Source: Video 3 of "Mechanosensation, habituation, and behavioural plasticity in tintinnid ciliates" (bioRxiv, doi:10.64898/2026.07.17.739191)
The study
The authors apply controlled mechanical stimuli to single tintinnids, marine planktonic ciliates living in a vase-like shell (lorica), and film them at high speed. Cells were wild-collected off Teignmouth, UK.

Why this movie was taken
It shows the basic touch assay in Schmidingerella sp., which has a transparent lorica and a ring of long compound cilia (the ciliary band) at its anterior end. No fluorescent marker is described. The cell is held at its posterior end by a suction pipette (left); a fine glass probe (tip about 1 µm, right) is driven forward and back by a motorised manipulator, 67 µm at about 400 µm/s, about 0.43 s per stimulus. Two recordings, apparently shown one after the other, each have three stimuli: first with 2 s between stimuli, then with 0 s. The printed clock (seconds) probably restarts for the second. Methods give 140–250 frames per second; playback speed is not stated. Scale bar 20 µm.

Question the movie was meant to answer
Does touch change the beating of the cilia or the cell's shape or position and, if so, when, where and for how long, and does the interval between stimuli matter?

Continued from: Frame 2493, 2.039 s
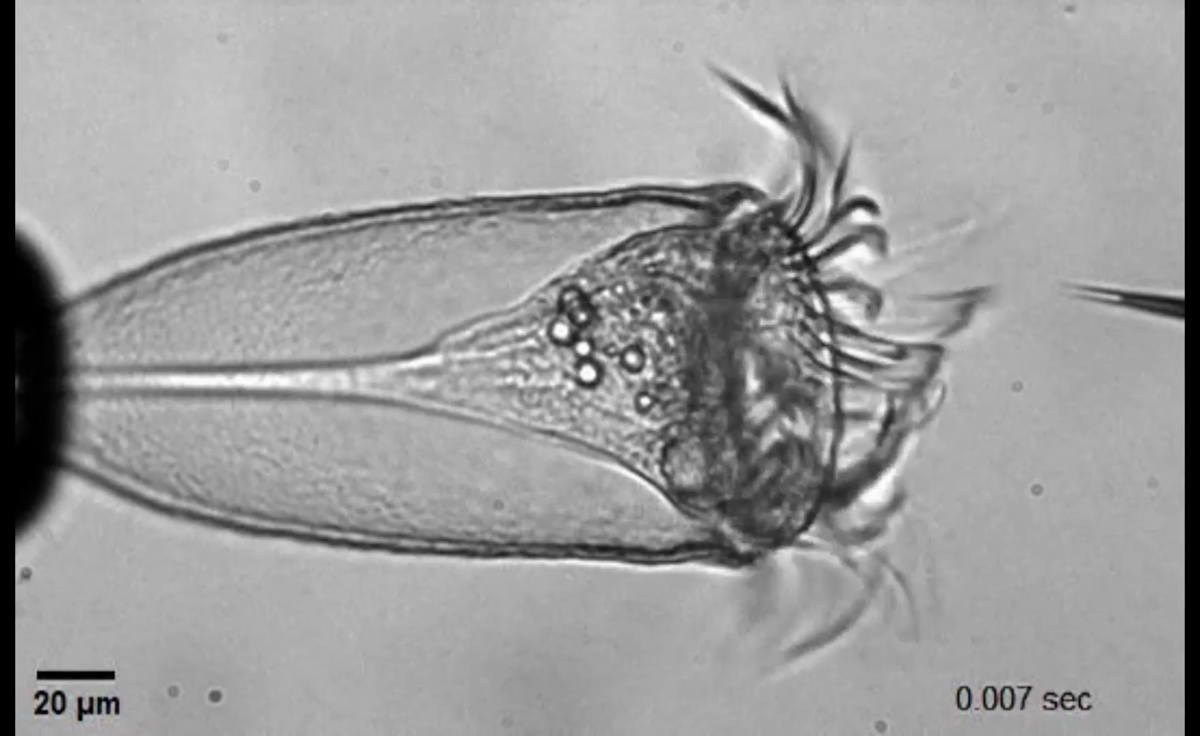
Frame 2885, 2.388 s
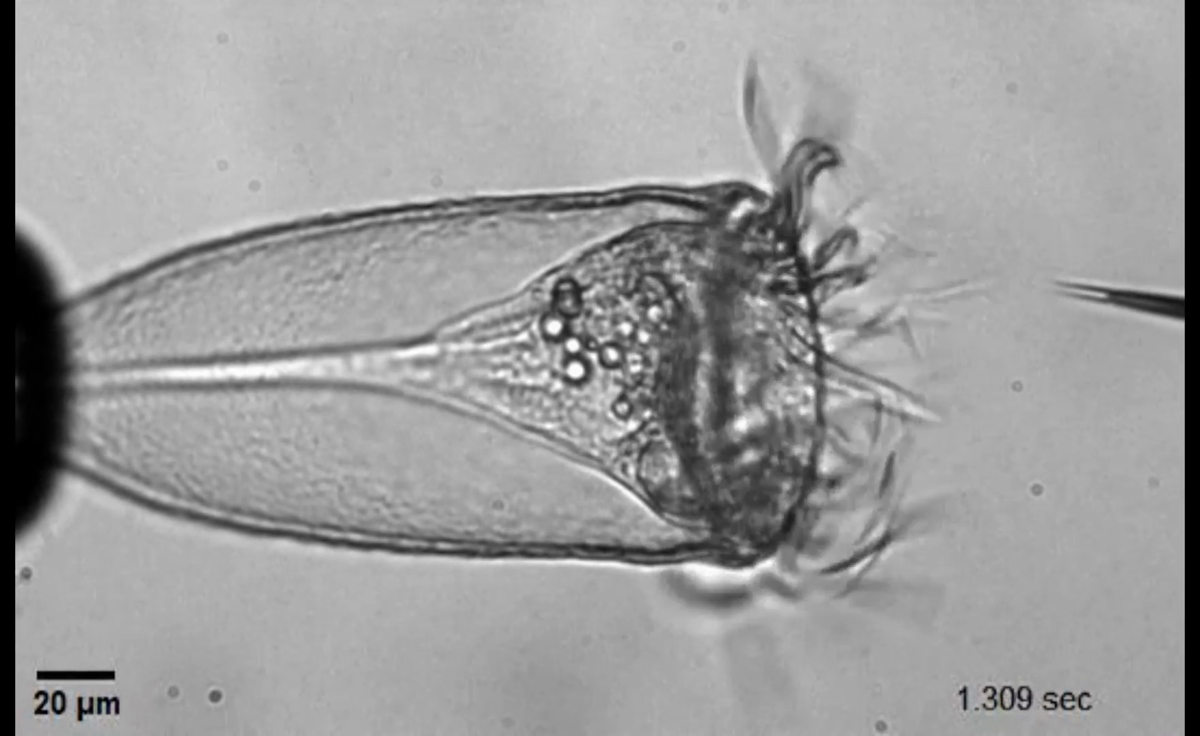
The cell reverses once without any touch, then goes into a second reversal at the first touch that continues through the next. After a few normal beats at about 33 Hz, the membranelles turn straight and forward-reaching at about 0.17–0.18 s, while the probe is still parked. The collar gap opens and the inclusions move back 2–3 µm, as in a touch-evoked response. Reversal can therefore start spontaneously, or from a stimulus not visible here. It is fading by 0.52–0.56 s, when hooks reappear and the body has nearly returned.

The probe sets off at about 0.53 s. By 0.60–0.64 s the whole ring has switched again, soon with tall loops on both flanks, and the body moves back 4–5 µm. The tip is near the rim at 0.71 s, withdrawn at about 0.89 s and near the rim again at 1.14 s. In between, the body stays back, the gap stays and the beat holds at 45–47 Hz, so the two responses fuse. The repeated loops are phases of this fast beat caught about once per cycle, not an arrest. A sustained calcium signal in the cilia would explain it.

The stalk bows but does not shorten visibly, and the cell does not retreat.

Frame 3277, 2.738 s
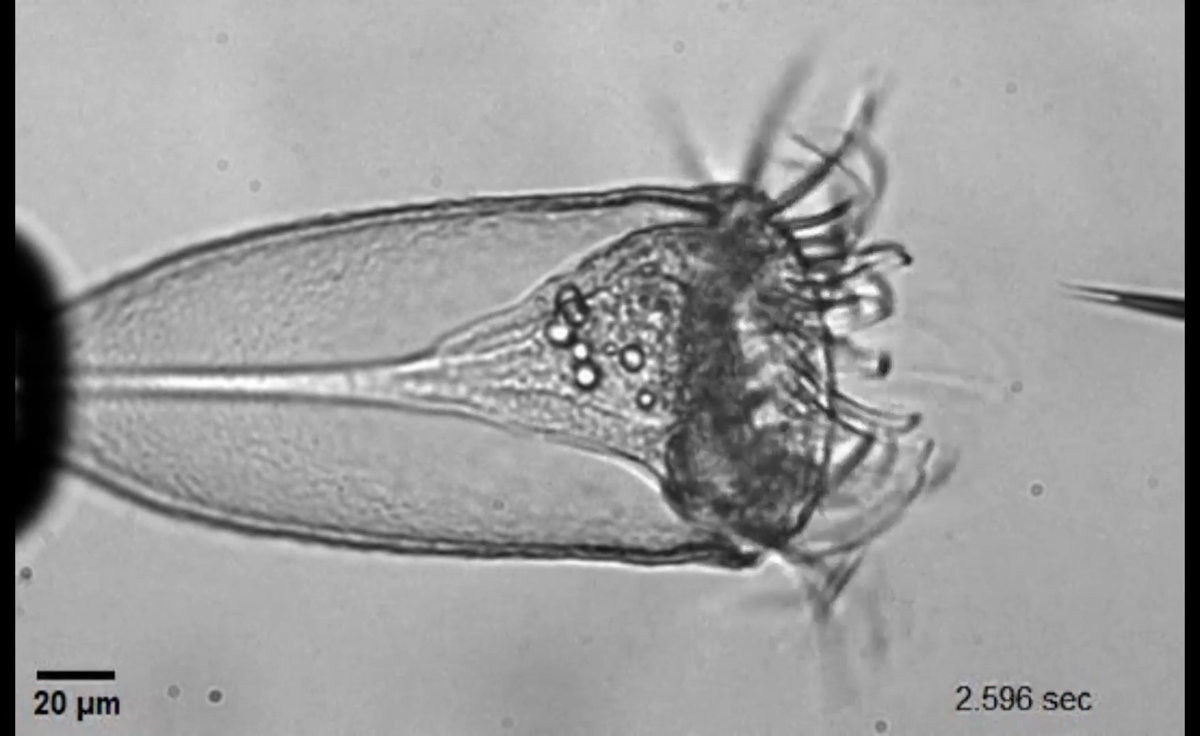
The cell takes its third close-spaced touch within the same continuing reversal, then restores both its ciliary rhythm and its body position. The probe moves in from about 1.38 s, is near the rim around 1.58 s and is withdrawn by about 1.76 s. Throughout, the membranelles keep their looping, reversed postures and the inclusions stay about 4 µm back. The beat slows gradually to near 40 Hz, so the signal may already be waning, but no normal beating returns until well after the last withdrawal.

The reversal ends at about 2.0 s, roughly 0.25 s after the probe left, having lasted about 1.4 s from the first touch. Splayed, hooked membranelles reappear in order, first beating at about 37 Hz and settling near 33 Hz by 2.3 s. The three touches therefore gave one merged response rather than three, several times longer than any spaced one.

Between about 1.97 and 2.1 s the collar and inclusions move forward by about 3 µm and the bowed stalk straightens. Their timing with the beat suggests that restored forward thrust pulls the cell out again, although relaxation of a slight contraction could look similar. Falling calcium in the cilia could end the reversal. The cell never withdraws.

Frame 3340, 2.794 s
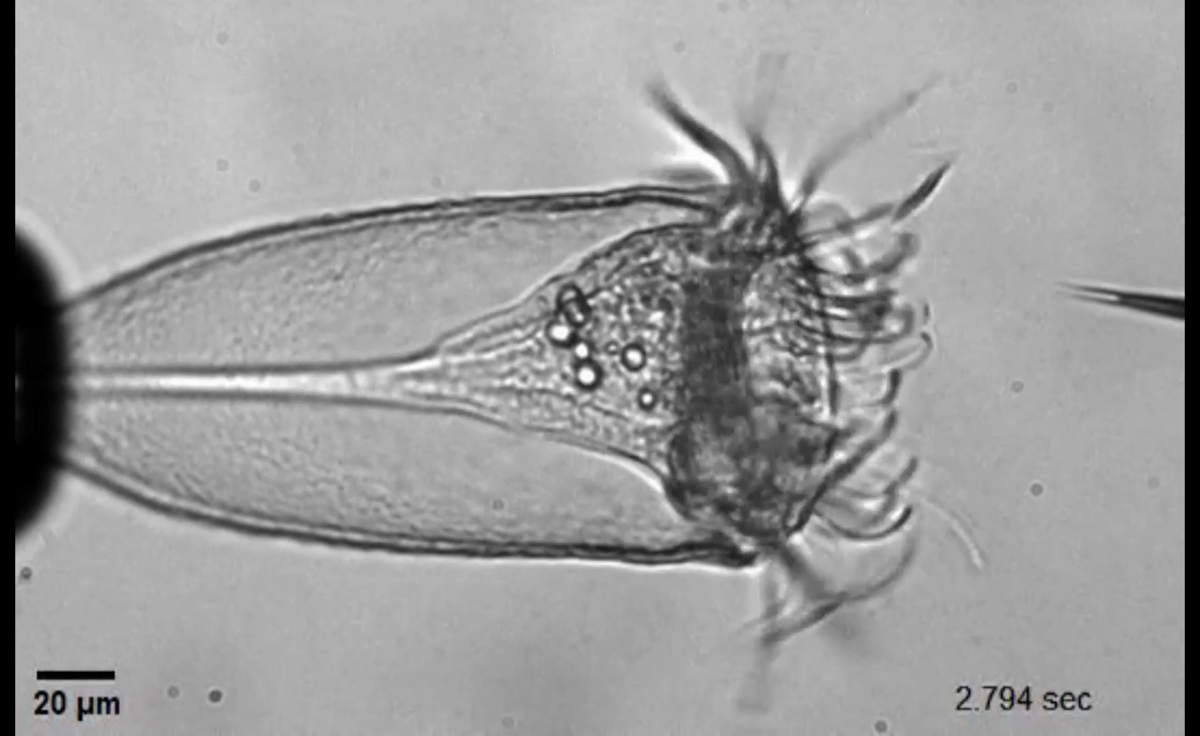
The cell is back in its undisturbed rhythm and ends the second recording extended, with no delayed withdrawal about a second after the probe cleared the cilia. Its membranelles beat at about 32 Hz and cycle through a small set of arrangements. Those at 2.638 and 2.794 s nearly match, with a splayed group on the flank and a straight membranelle reaching ahead of it, and the hooked series at 2.596 s largely recurs at 2.780 s. Neighbours stay graded in bend, consistent with a metachronal wave, the basis of swimming and feeding currents in tintinnids.

The arrangement changes greatly in only 0.014 s, between 2.681 and 2.695 s. That is close to half a beat at this rate, so membranelles caught at one end of the stroke are near the other.

Pale patches in front of the collar again come and go with the beat, while the gap within the collar stays closed and the stalk, inclusions and collar hold still. Any touch-triggered calcium signal has probably ended. Even closely spaced touches lengthened the ciliary response without provoking a visible retreat.

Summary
*Schmidingerella* sits in its lorica on an extended stalk and works its mouth with a ring of membranelles, bundles of cilia that beat together. Undisturbed, they beat at about 32–33 Hz in a graded, metachronal series. Touch switches the whole ring to a faster beat, about 55 then 47 Hz, with straight and looping postures. The movie's title card calls this ciliary reversal, and the same species reverses its water flow in a companion recording.

In the first recording, the switch comes at about 0.57, 3.01 and 5.46 s, as the probe reaches the outer sweep of the cilia. It lasts about 0.5, 0.4 and 0.3 s. In the second, a reversal begins without touch at about 0.17 s and is fading by 0.55 s. The three touches then give one reversal from about 0.60 to 2.0 s, before the resting beat returns.

During each reversal the body shifts back a few micrometres and the stalk bows, but the cell never withdraws. Depolarisation with calcium entry could spread such a signal around the ring, as calcium triggers reversal in Paramecium (PMC9946239), but the movie shows neither voltage nor calcium.

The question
The movie largely answers it for this cell. Touch changes beat frequency and posture around the whole ring within about 20 ms. It also shifts the body back 4–5 µm, slightly less at the first touch, and opens a gap in the collar. All recover with the beat, although exact postures settle over a further few tenths of a second.

The interval matters. With 2 s of rest each touch gives a separate reversal (3.02–3.40 s, for example). With none, the fast beat and the backward shift persist between contacts (0.60–2.0 s, second clock) and end about 0.25 s after the last withdrawal. The spaced reversals shorten, but three touches cannot establish habituation. The probe also approaches one flank first, then nearer the middle of the mouth, and a spontaneous reversal precedes the second series, so interval is not the only difference. Stroke direction is hard to follow at this sampling, and pushed fluid remains a possible trigger.

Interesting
First, the ring reverses before the probe moves in the second recording (0.17–0.55 s), with the same collar gap and a smaller body shift. The reversal programme apparently does not need contact, so touch may trigger an excitable switch that can also fire alone. I am confident of the event, less so that it is spontaneous, since vibration is not excluded. Long unstimulated recordings with a parked probe would decide.

Second, the body moves back and the stalk bows, both in step with the reversed beat. Reversed thrust probably slackens the stalk; active shortening should pull it taut (moderate confidence). The contractile stalk contains a myoneme (PMC7384128), and this species retreats fully into its lorica when vibrated in another companion recording, so contraction looks very different and may need a stronger signal or another pathway. Flow tracking with calcium imaging, plus low-calcium seawater, could separate them.

Third, the switch begins while the tip is still about 30–40 µm from the oral rim. The membranelles or the fluid around them may therefore carry the stimulus (moderate confidence). Near-miss probe controls and finer time sampling would help to tell contact from flow.

